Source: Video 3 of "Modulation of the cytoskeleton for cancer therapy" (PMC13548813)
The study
The author develops computer vision tools to measure cytoskeletal dynamics, mainly of microtubules, in cancer cell lines and patient-derived organoids, aiming to relate them to drug response.

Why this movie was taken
It is part of initial lattice light-sheet imaging of live cells grown in 3D in Matrigel, before any drug treatment, chosen to limit photodamage and give isotropic x-y-z resolution (stated as 1 µm). No caption is available. The methods say prostate cancer organoids and breast cancer cell line cells were both imaged this way, so which is shown is unsure. The label is probably EB1ΔC fused to two fluorescent proteins (EGFP in the organoids), a marker of growing microtubule plus ends, but this is not stated for this file. Single greyscale panel, 15 frames, no printed clock or scale bar. Frame interval is not given, and it is unsure whether the frames are time points or successive focal planes.

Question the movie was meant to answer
Can labelled microtubule ends be seen and followed in cells in 3D culture with this microscope, and how are they distributed and moving?

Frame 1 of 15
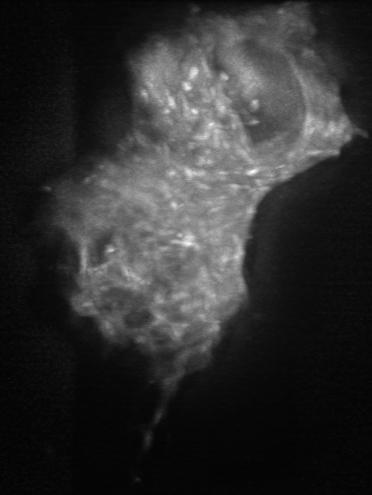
This is one elongated cell, or two closely joined cells, embedded in Matrigel and most likely expressing EB1ΔC fused to two fluorescent proteins. EB1's N-terminal domain recognises the nucleotide state of freshly added tubulin, so in other cells the marker makes a short comet at each growing plus end that fades as the lattice matures. Without its C-terminus, EB1ΔC should track ends while recruiting few of EB1's usual partners. Microtubules grow, pause and shrink, and comets report only growth. The test here is whether those ends can be resolved and followed in a cell shaped by a 3D matrix.

The cell looks to be in interphase: a large, smooth-edged oval that largely excludes the marker is probably the nucleus, and no spindle is visible. Short streaks fill the cytoplasm and align across the narrow waist between the two lobes, suggesting microtubules run parallel there. Much signal is diffuse, as expected for unbound marker. The rounder bright bodies beside the nucleus are less comet-like and could be aggregates or vesicles. Dark pockets in the far lobe are probably vacuoles, and a thin process tapers from it into the matrix. Growth direction cannot be read from one frame.

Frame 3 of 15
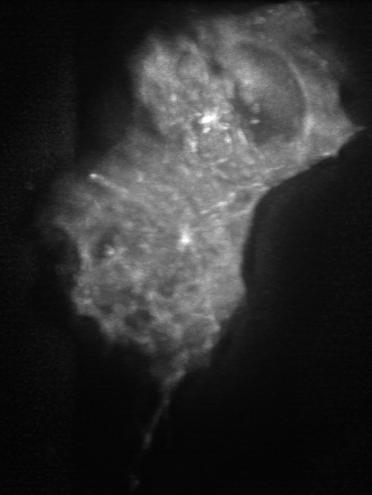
The cell is rearranging its internal contents while its shape largely holds. The outline, presumed nucleus and far-lobe pockets stay put as most cytoplasmic streaks are replaced, which favours successive time points over focal planes, though small focal shifts could contribute. Ends cannot be linked if each one grows further between frames than the gap to its neighbour, so none can be given a direction. At the nuclear lobe's outer corner a fine protrusion changes shape between frames, so that edge at least is active.

Rounded bodies scattered beside the nucleus give way to a bright cluster there; one possibility is dynein-driven gathering of vesicles toward a microtubule-organising centre. In the far lobe, a bright patch stays in place and now looks compact, with faint rays. It could be a centrosome sending out microtubules, and a focus in each lobe would fit two joined cells, but neither is proven. Waist streaks now slant toward the concave edge, still roughly parallel. A long, bright-tipped line at the opposite flank, faint one frame earlier, seems too long for one comet and may be a microtubule bundle or membrane fold.

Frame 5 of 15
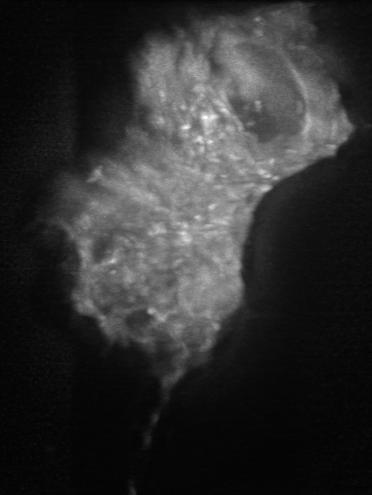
The nuclear lobe holds on to a bright site beside the nucleus while the bodies around it spread out. The cluster loosens into separate spots, but a bright patch is back at almost the same place by this frame. Gathering near an organising centre therefore remains possible, with the surrounding bodies probably moving to and fro around it.

The focus in the far lobe dims and breaks into several patches, which still lie at or close to its old position. A centrosome drifting partly out of the thin light sheet would look like this, as would a loosening cluster, so its identity stays open.

Short streaks now lie roughly parallel and nearly transverse at the concave edge of the waist and in the adjoining far lobe, while others follow the nuclear margin. If these are EB1ΔC comets, microtubules are still growing along shared local paths, perhaps guided by the cell edge and nucleus. Individual streaks still cannot be matched between frames.

The long line at the flank is gone, leaving small spots and then an irregular body, which argues against a stable microtubule bundle. The fine protrusion at the nuclear lobe's corner has faded to a trace, so it has withdrawn or left the sheet.

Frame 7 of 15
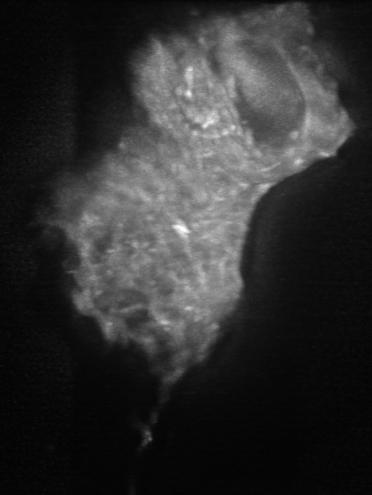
The far lobe's focus is compact again and has begun to move toward the waist. The scattered patches condense into a bright point with short rays, which then becomes an elongated body with a faint tail. It now lies about one fifth of the nucleus's short width from where it was compact at frame 3, while the nucleus and the dark pockets have not shifted. A centrosome nucleating microtubules could drift like this and change shape as it turns in the thin sheet, but a transported marker aggregate could too.

Beside the nucleus, the bright site becomes a rod and then a less compact patch with an arc of small spots on its waist side and a short row further from the waist. The place is kept while its contents change. A rounded body that lay over the nucleus has meanwhile faded away, so it was not a fixed nuclear structure in this plane.

Growing ends, if the streaks are comets, still follow the cell's geometry: a longer curved streak bends between nucleus and concave edge. In the thin process, a standing bead flares to roughly twice its usual brightness as the far part dims, possibly cargo reaching a local swelling. Growth direction remains unreadable.

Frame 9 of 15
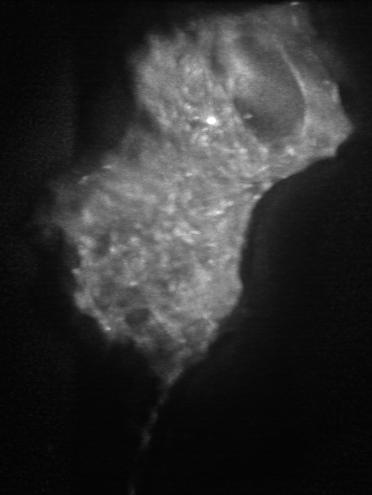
Each lobe has now shown its own compact bright point, the far lobe's first and then the nuclear lobe's. In the far lobe, the elongated body becomes a point a little nearer the waist, approached by a long faint line, and then only scattered streaks remain. Having been followed through eight frames over about a third of the nucleus's short width, it was probably one lasting structure, now out of the thin sheet or dispersed. Beside the nucleus, the patch tightens into one very bright point ringed by small spots and short streaks, at the site marked since frame 3. Two centrosomes with nearby growing ends would fit, and so would two joined cells, but vesicle clusters or marker aggregates are not excluded.

Microtubule ends, if the streaks are comets, still run nearly transverse at the concave edge, and a bright line briefly follows the near side of the nucleus, possibly microtubules along the envelope. A short dark line entering from the concave edge persists, possibly a boundary between two cells.

A tiny streak over the nuclear margin is present again, unlike the comets. The process loses its flare but keeps a bead at the same site, which favours brief arrival of material at a fixed swelling.

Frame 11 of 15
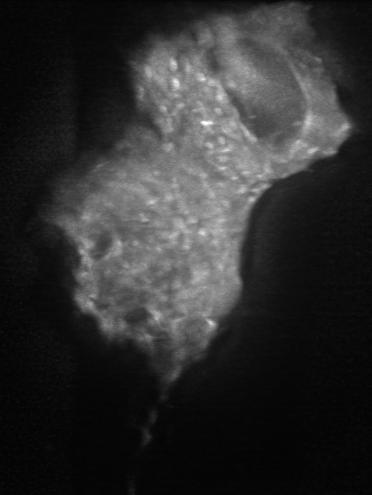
The lobe with the nucleus keeps one compact site active while the cytoplasm around it reorganises. The very bright point becomes a stack of short bars and then a single bar, all at nearly the same spot beside the nucleus. That persistence strengthens the centrosome idea, perhaps with growing ends changing around it. In U2OS cells, EB1-GFP comets likewise emerge from a single perinuclear locus, most likely the centrosome (PMC4074188). A turning aggregate remains possible.

Around it, many rounded bodies now fill the cytoplasm out to the cell edge. Their appearance together suggests a small focal shift as much as transport; they may be vesicles, or comets growing through the plane and seen end-on. A bright line again follows the near side of the nucleus, this time through two frames, possibly microtubules running along the envelope.

In the far lobe, a bright transverse streak appears and is lost within one frame, as a short-lived comet would be, and no compact focus returns.

The process keeps its bead at the same place, further support for a fixed swelling.

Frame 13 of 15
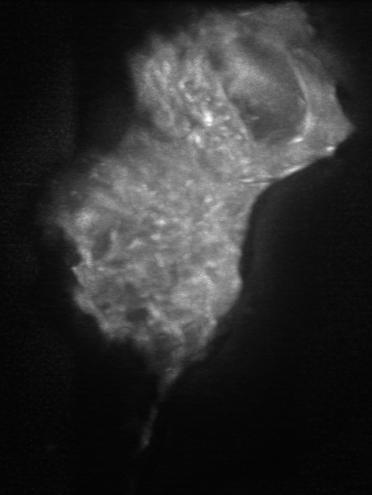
The lobe with the nucleus keeps its active site while what occupies it changes again. The single bar becomes a round body with bright satellites, then an irregular bright body with a second one nearer the waist. The round body is about one fifth of the nucleus's short width, barely wider than the point seen there at frame 9, so its size gives little reason to call it a new structure. That is broad for a bare centrosome, but comets crowded around one could blur into a spot this size. An endosome or lysosome cluster, or a marker aggregate, fits as well. The smaller bodies beyond it give way to curled, ring-like contours, possibly vesicle rims or membrane folds.

At the concave edge, fine parallel lines appear in the last frame on both sides of the short dark line and continue along the edge of the nuclear lobe. They are long for comets; cortical microtubules or folded membrane at a cell boundary could produce them.

The far lobe keeps exchanging short streaks, without a compact focus. The process retains its bead while its distal part fades, probably leaving the light sheet.

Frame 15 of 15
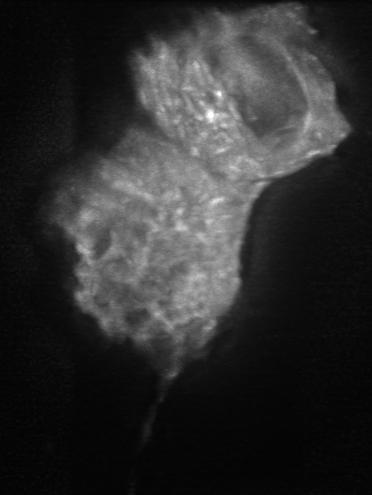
The two lobes now look more like two joined cells. The dark line at the concave edge can be followed as a seam toward the notch on the opposite flank. Dark stretches along this same path were already present in earlier frames, about as deep at frames 4 and 11, so the cells have probably been separate throughout and the boundary is now better placed in the sheet. No second nucleus is visible, so a fold in one cell remains possible.

In the nuclear lobe, short streaks now align with the near side of the nucleus, and new ones cross its end nearest the waist. If these are comets, microtubules are growing along and over the nucleus. The bright body there becomes a short bar, then a compact point with a second nearer the nucleus, still at the site held since frame 3. A centrosome is the reading that best fits such a fixed place, though vesicles and aggregate remain possible.

The fine lines at the concave edge fade within two frames, arguing against stable cortical microtubules, although a focal shift could hide them. The process's far end faintly reappears, supporting movement through the sheet rather than retraction.

Overall, candidate growing ends can be seen and their local alignment read, but this sampling does not let me follow individual ends or measure growth.

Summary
Growing microtubules add tubulin at their plus ends, and EB1ΔC, the probable label, marks only ends that are growing. This interphase cell, or joined pair, keeps its outline, presumed nucleus and dark far-lobe pockets through frames 1–15, while most cytoplasmic streaks are replaced between frames. That favours time points over focal planes, although small focal shifts probably contribute.

If the streaks are comets, growth repeatedly follows the cell's geometry: nearly transverse at the concave waist (frames 1–9) and along or over the nucleus (frames 6, 8, 10–11 and 13–15). Two bright foci outlast the streaks. One beside the nucleus holds nearly the same place from frame 3 to 15 while changing between cluster, rod, point and bar. The other, in the far lobe, moves toward the waist over frames 1–8 by about a third of the nucleus's short width, dimming at frames 4–5, and is no longer compact from frame 9. Centrosomes, vesicle clusters or marker aggregates could explain them. The thin process persists with a standing bead that flares at frame 7. A dark seam, partly visible in earlier frames and clearest at frame 15, suggests two cells. Real intervals are unknown, so I give frame numbers only.

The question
Partly. Candidate microtubule ends can be seen inside a cell in 3D culture: short streaks stand out from diffuse signal in frames 1, 9 and 15. Their distribution is also readable: they occur through both lobes, with local alignment at the waist and beside the nucleus, rather than one clear radial array. Following them fails. Streaks are replaced almost completely between neighbouring frames, and a bright far-lobe streak at frame 10 lasts only one frame, so I cannot link ends or obtain direction, speed or lifetime. For comparison, EB1-GFP comets in U2OS cells grow at about 19 µm/min and were followed with a frame every 3 s (PMC4074188). Larger, slower structures can be followed here: the two foci and the bead. Without a confirmed label, frame interval or scale, some bright bodies may not be microtubule ends at all.

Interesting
1. The two lobes each have one bright focus, nearly fixed beside the nucleus (frames 3–15) and moving toward the waist in the far lobe (frames 1–8). One centrosome in each of two cells is the reading I favour, with low to moderate confidence. Aggregates are a real alternative: a different EB1 deletion mutant, lacking the microtubule-binding end, forms shape-changing aggregates around the centrosome in COS-7 cells (PMC1090566). Co-imaging a centrosome marker and a lysosome dye in fast volumes would separate these.

2. The dark line at the concave edge can be followed as a seam by frame 15, but parts of the same path are as dark at frames 4 and 11, so it is probably coming into view rather than forming. Two touching cells is the likelier reading, with moderate confidence, but no second nucleus is seen. Membrane and DNA dyes with full volumes would test this, and show whether streak alignment at the waist reflects a cell contact.

3. A tiny streak over the nucleus near its margin stays in about the same place (frames 1–5 and 8–15, hardly visible at 6–7) while cytoplasmic streaks turn over. A rounder body beside it fades away by frame 7. The streak could be a nuclear envelope fold holding cytoplasm, or a stuck aggregate. Confidence is moderate for persistence, low for identity. A lamin marker and photobleaching would show whether it sits in a fold and exchanges marker.

